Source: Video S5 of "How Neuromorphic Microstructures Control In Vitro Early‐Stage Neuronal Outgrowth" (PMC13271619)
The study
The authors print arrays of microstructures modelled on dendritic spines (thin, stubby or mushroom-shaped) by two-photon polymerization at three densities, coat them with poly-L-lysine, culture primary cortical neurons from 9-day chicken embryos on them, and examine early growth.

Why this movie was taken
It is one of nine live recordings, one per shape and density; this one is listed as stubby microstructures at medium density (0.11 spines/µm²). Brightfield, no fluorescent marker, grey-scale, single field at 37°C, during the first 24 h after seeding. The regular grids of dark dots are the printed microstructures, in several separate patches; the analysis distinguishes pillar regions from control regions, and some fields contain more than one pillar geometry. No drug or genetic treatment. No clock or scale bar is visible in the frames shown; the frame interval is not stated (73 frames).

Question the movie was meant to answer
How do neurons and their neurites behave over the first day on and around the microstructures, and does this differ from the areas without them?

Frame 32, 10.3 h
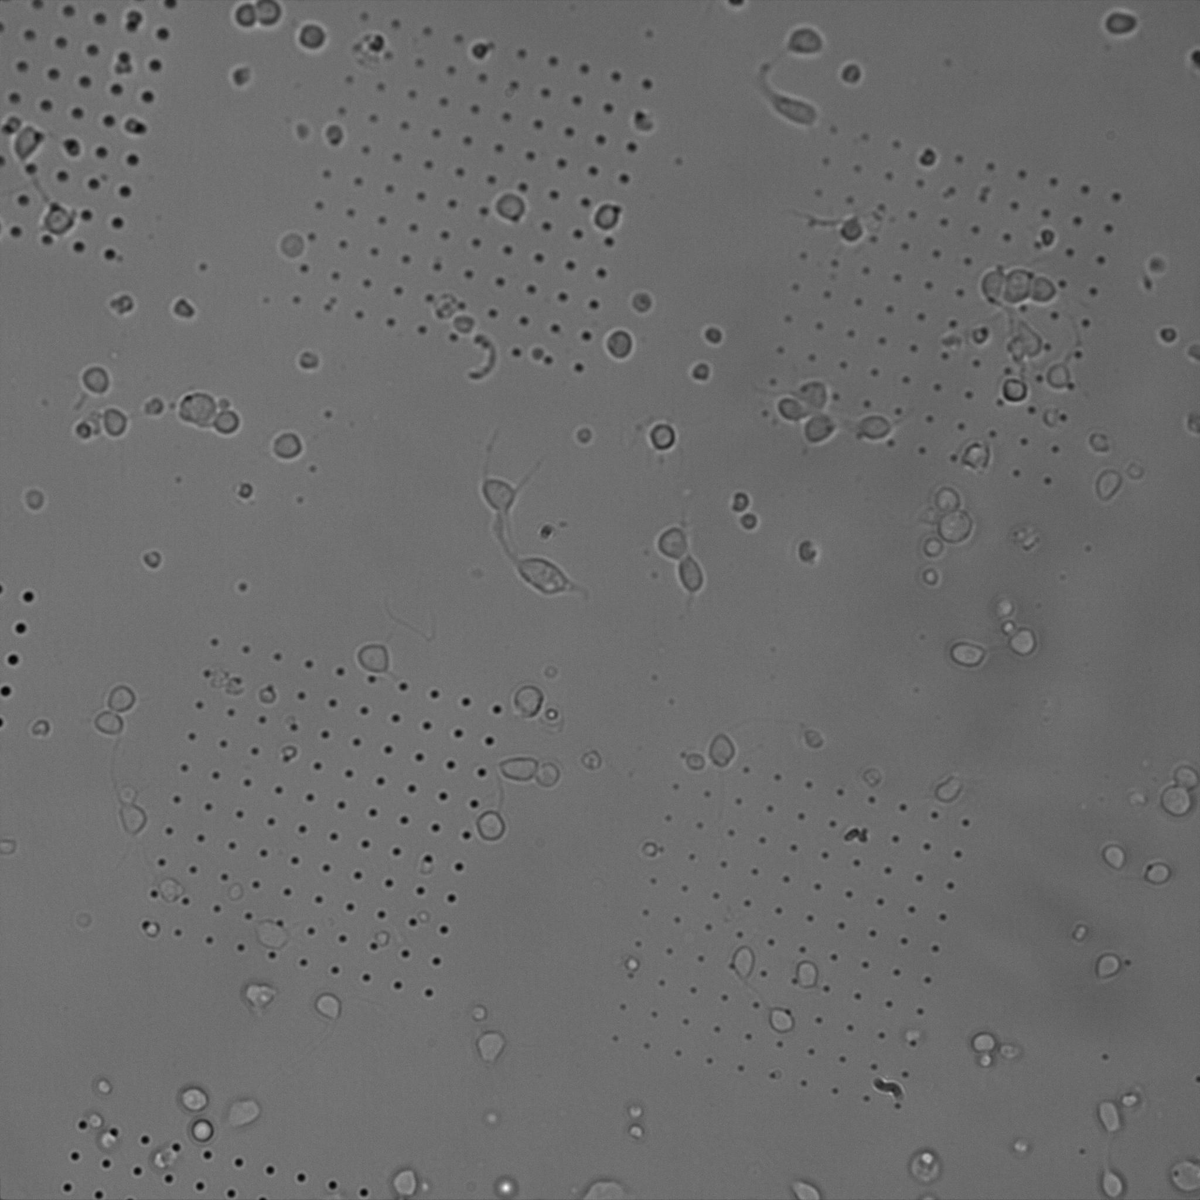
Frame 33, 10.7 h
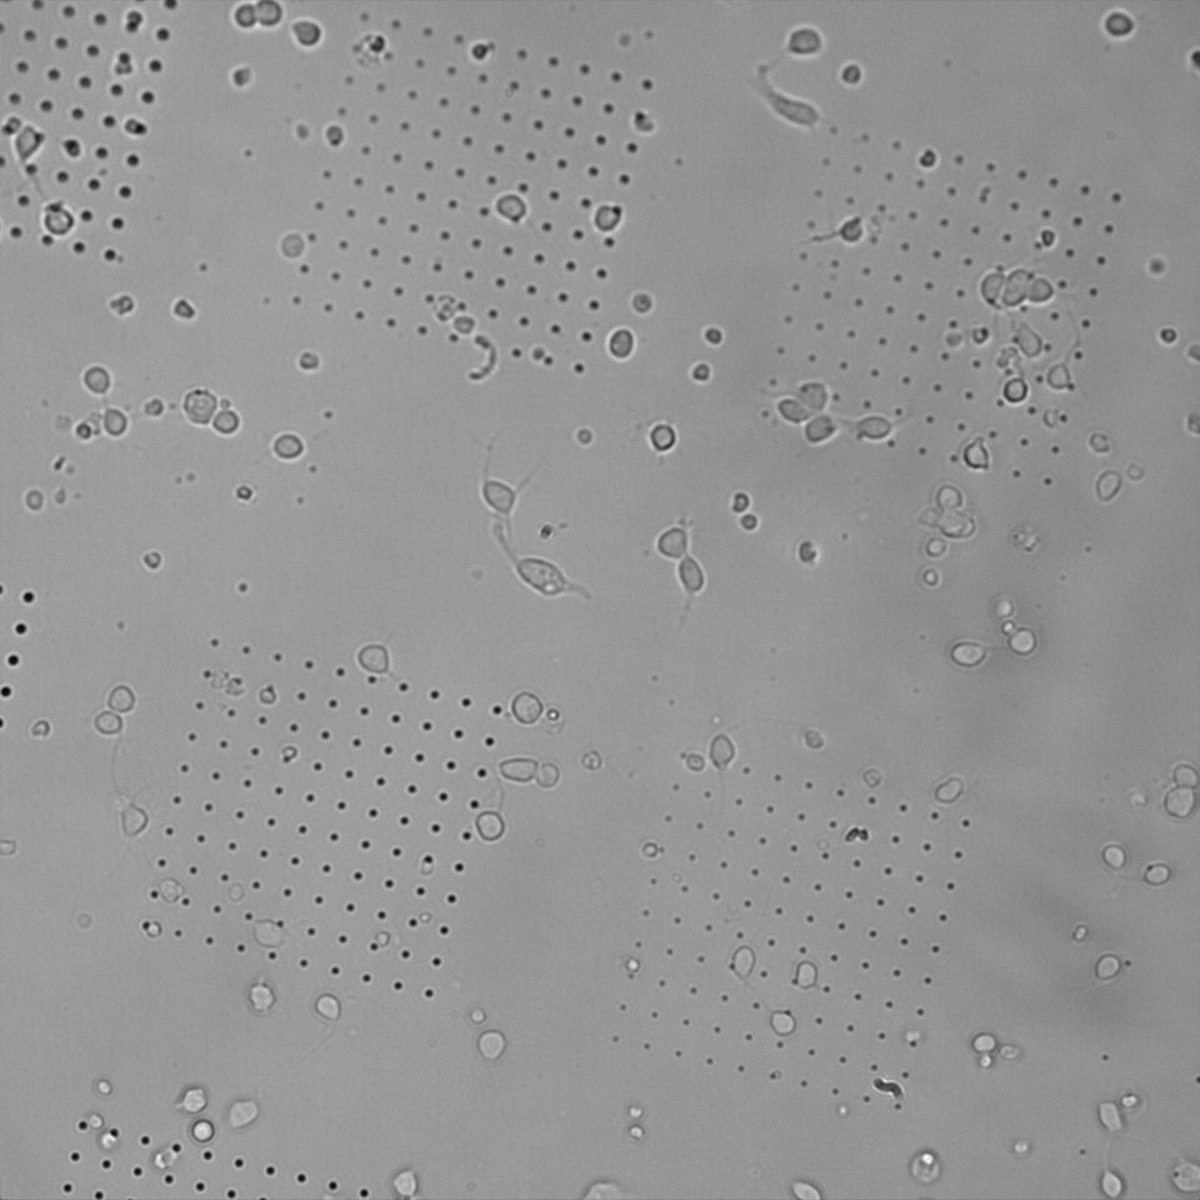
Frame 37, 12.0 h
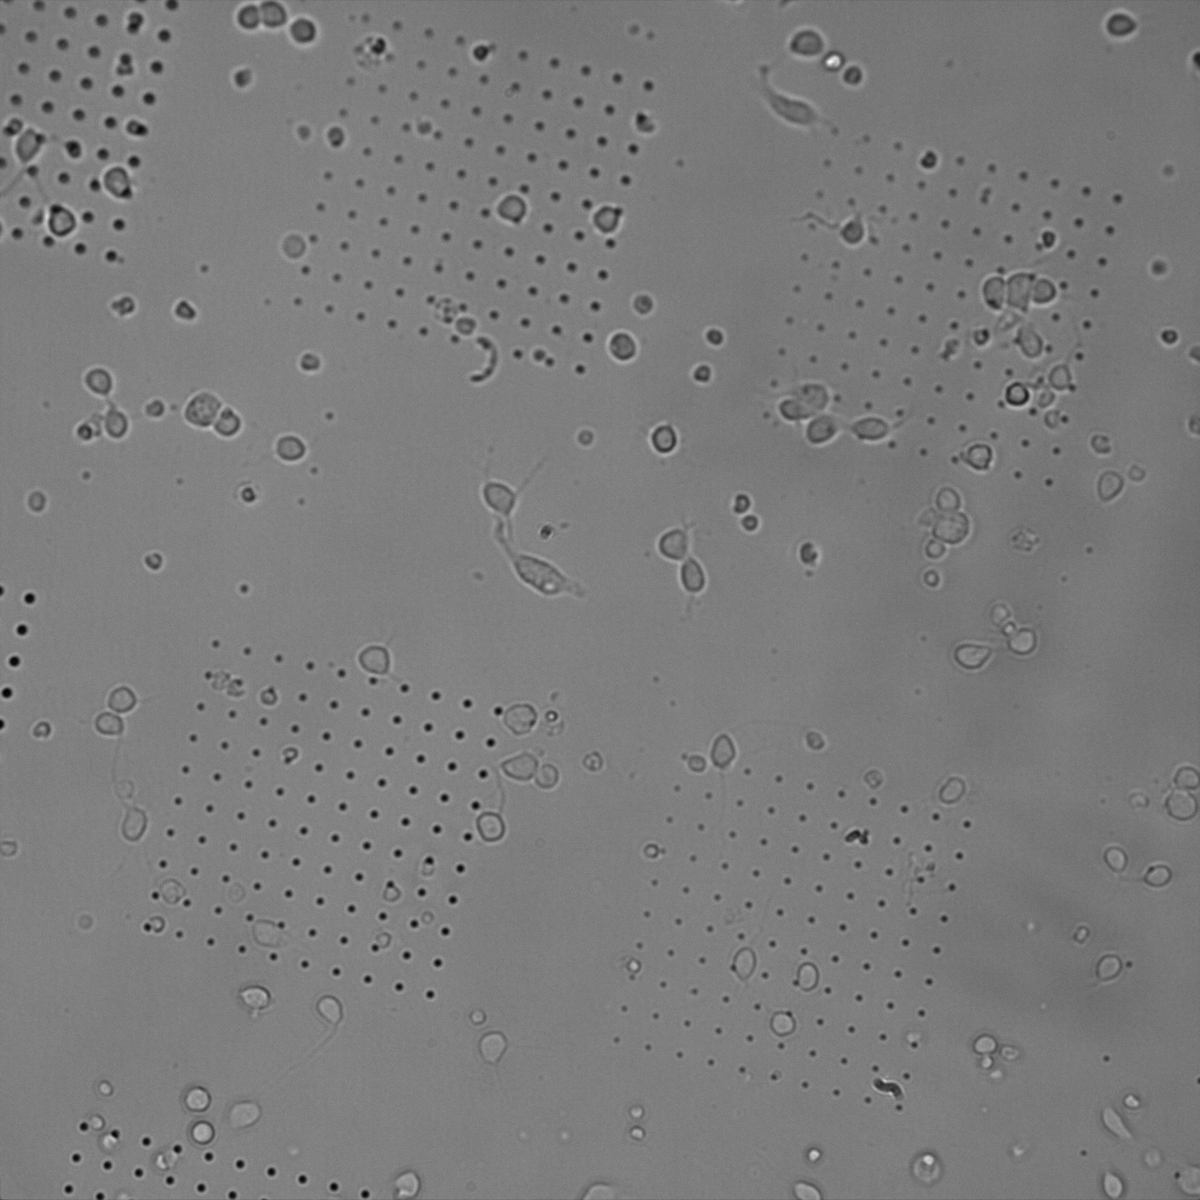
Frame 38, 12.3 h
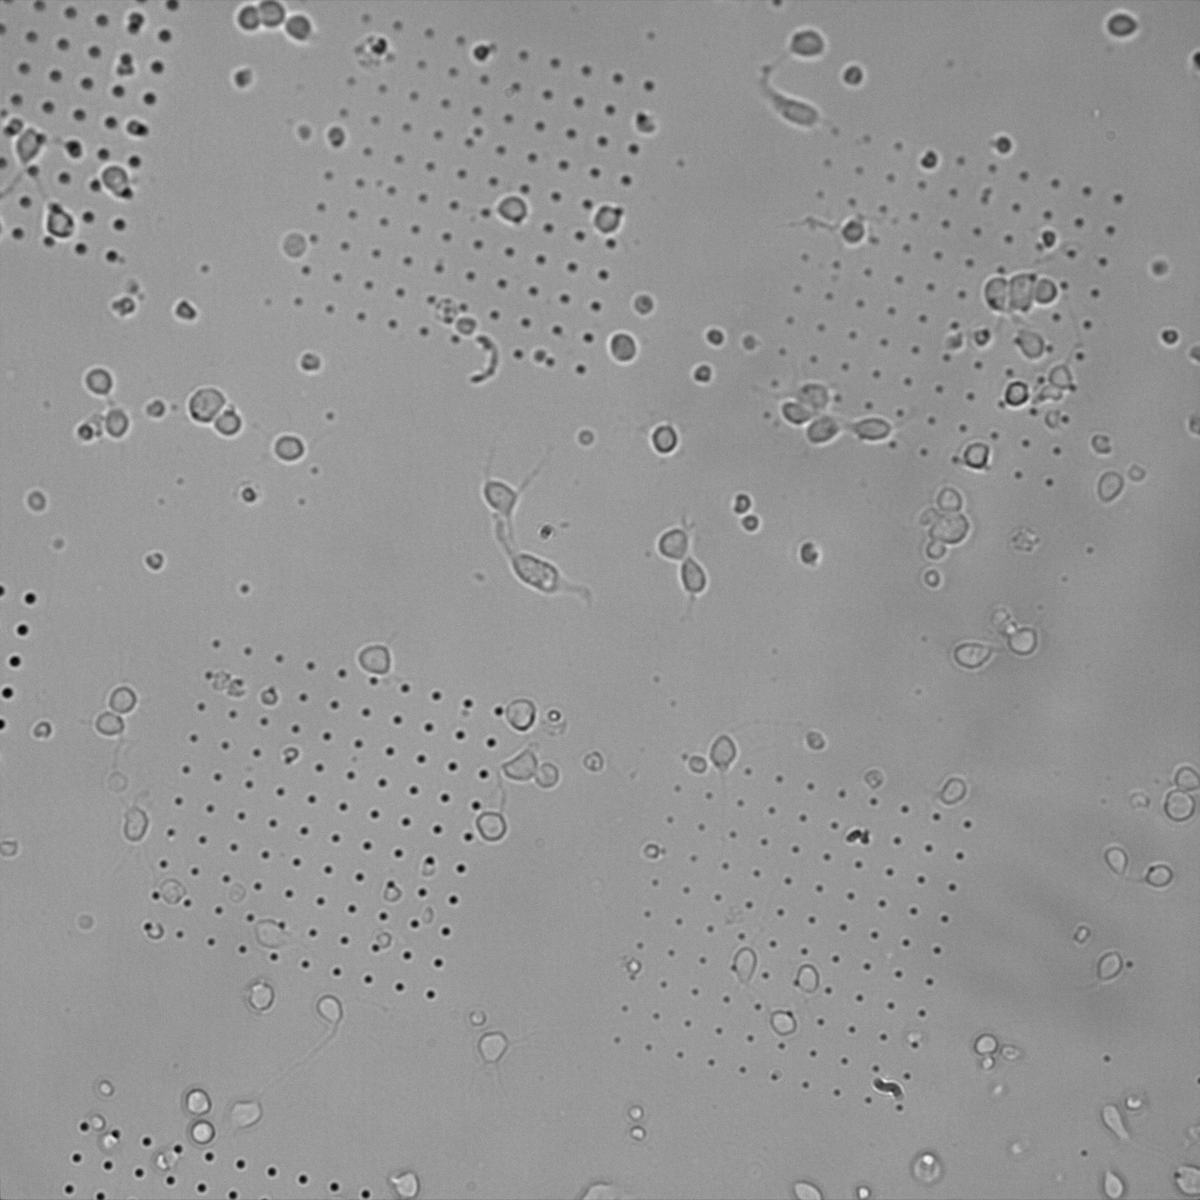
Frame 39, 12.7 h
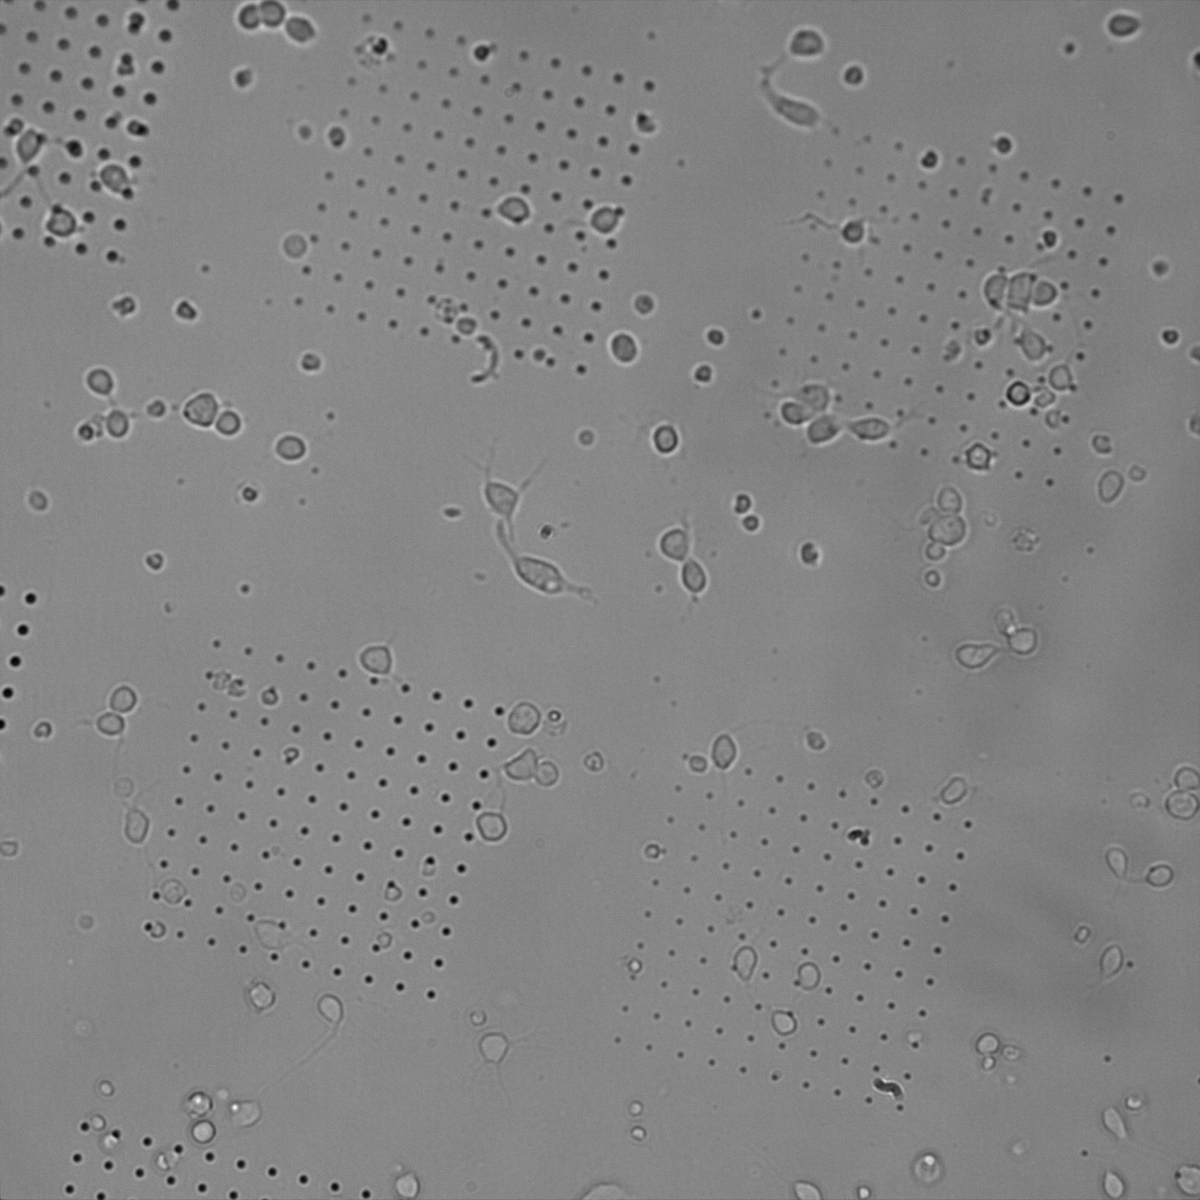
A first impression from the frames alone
A resident neuron, round for about 10 h, sends a process toward a cell that appears to have newly landed beside it. Seen: the right-hand soma is present from the start without an obvious process. A second soma is visible to its left by about 10.0 h and was not evident in the sheets up to 9.3 h. A faint thread lies beside the resident by 12.7 h, points at the newcomer at 13.0 h and meets it by 14.0 h. Both somata are stretched along the line by 17.7 h. The notes weigh pillar guidance against a neighbour, but not the order of arrival, then sprouting. Inference: a newly arrived cell could trigger or orient symmetry breaking in a dormant one, through a short-range cue, an unresolved filopodium from the newcomer, or mechanical contact. Chance timing or a captured thread remain possible, and this is one pair.

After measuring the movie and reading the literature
Resident neuron sprouts toward a newly landed cell
One chick neuron that had stayed round for over 12 hours put out a process toward a cell that had settled about 30 micrometres away three hours earlier, but only 1 of about 10 such residents did this and round cells without a new neighbour also sprouted, so a trigger by the newcomer is not shown.

What speaks against the claim comes first. The claim needs residents to sprout more often, and toward the newcomer, after a landing. Of about ten round, non-touching residents beside seven landings, only the original one did so. In the same movie about two of five isolated round residents sprouted with no newcomer soma nearby. These counts are small, unblinded and include cells that may be dying, so they lower the claim without refuting it. A matched before-and-after rate and a flat-ground angle test could not be made.

The event itself is real, in one pair. A round cell sits against a pillar and shows no resolved process in sampled frames to about 12 h. A second, fully formed soma is absent at frame 29 and present at frame 30 (9.7 h), about 30 µm to the left; no nearby cell disappeared, so it settled from suspension. Three hours later the resident's facing edge bulges and a thread emerges at frames 39-40, from 10 to more than 50 baseline standard deviations, while a control segment stays flat. A ring scan finds a lasting process only on the facing side; a few brief earlier signals at other angles are mostly explicable by a pillar or drifting filaments, but early filopodia are not excluded. The thread is strongest at the resident, at times retracts to its half, and is firmly continuous only from frame 54 (17.7 h), later than the stated 14.0 h. The resident shifts about 2 µm toward the newcomer, and both cells elongate. The resident probably owns the process, though the newcomer's intermittent far-side streak leaves a bipolar newcomer possible.

The cause is untested. The thread lies at 11°, between the neighbour's bearing (7°) and the pillar row (13°), so neighbour and pillars are confounded. Commoner routes to linked pairs in these movies are landing on an existing neurite, or migrating to a neighbour.

The source paper's text and Figs 1, 2, 3 and 5 do not consider arrivals or neighbours; Fig. S7 could not be opened. The nearest paper opened, PMC3681759, shows pillars setting the first sprout of round neurons; contact-induced polarization and growth toward neighbours are also known. Only the timed order in one pair is new.

I favour spontaneous sprouting along a pillar lane (about 63%) over a neighbour-triggered response (about 21%) and a newcomer-owned process (about 12%). Dropping labelled cells at random angles around round neurons on flat ground would decide.

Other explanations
1. The newcomer triggered or oriented sprouting, by a cue or an unresolved filopodium. About 21%. FOR: sequence, facing side, 3 h lag, later firm link. AGAINST: 1 of about 10 residents beside arrivals, versus about 2 of 5 without; neighbour bearing confounded with pillar row.
2. The process belongs to the newcomer: a thin invisible shaft whose visible tip was captured by the resident. About 12%. FOR: intermittent far-side streak, nearly collinear; the frame 39 fragment is faint. AGAINST: signal strongest at the resident throughout, retracts to its half, and its edge advances first.
3. Drifting debris caught between cells. About 3%. FOR: filaments drift through (frame 34). AGAINST: persists 34 frames, thickens, both cells deform.
4. Registration, focus or splice artefact. Under 1%. Drift is at most 1 px per frame; control segment flat.

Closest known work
Nearest opened: PMC3681759 (Micholt 2013). Round stage-1 neurons at a pillar border put their first sprout on the pillar side, with N-cadherin and Golgi oriented there. Same: an external contact sets the first-sprout site. Differs: no arriving neighbour. It supports the pillar rival.
PMC4389351 (opened; review): contact with existing axons through TAG-1 stimulates axon formation by multipolar cells (Namba 2014), and N-cadherin acts as a polarity signal. Differs: in vivo, by contact.
PMC6783273 (opened): cultured cortical neurons grow and migrate toward neighbours and cluster over weeks. Differs: no single timed landing.
PMC3343329 (Gärtner 2012): tried, not available; known only through the two papers above.
PMC6728047 (abstract only): chick ganglia co-orient outgrowth, dissociated sympathetic neurons do not.
Left as new: only the timed order of landing then facing sprouting at about 30 µm, in one pair.

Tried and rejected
Crawling-in of the newcomer: rejected, no nearby cell lost. Registration or focus artefact: rejected. Landing detector: found the known landing, but many hits are debris, cells coming into focus or moving cells, so pairs were scored by eye. Other5 frame 19: the newcomer lands on an existing neurite. Main frame 28 and other4 frame 22: the newcomer elongates or migrates to the resident. Other4 frame 24: the newcomer sprouts away from its round neighbour, which stays round. Angle test: cannot decide (7° versus 13°). The ring scan of the lone resident in a check was centred about 17 px off that cell and is discarded; a check images are used instead. The automatic resident list of a check contains duplicates, pillars and debris (89 hits, first 48 shown), so its count is only approximate. A check gave no output and a check crashed; redone as 19 and 29.

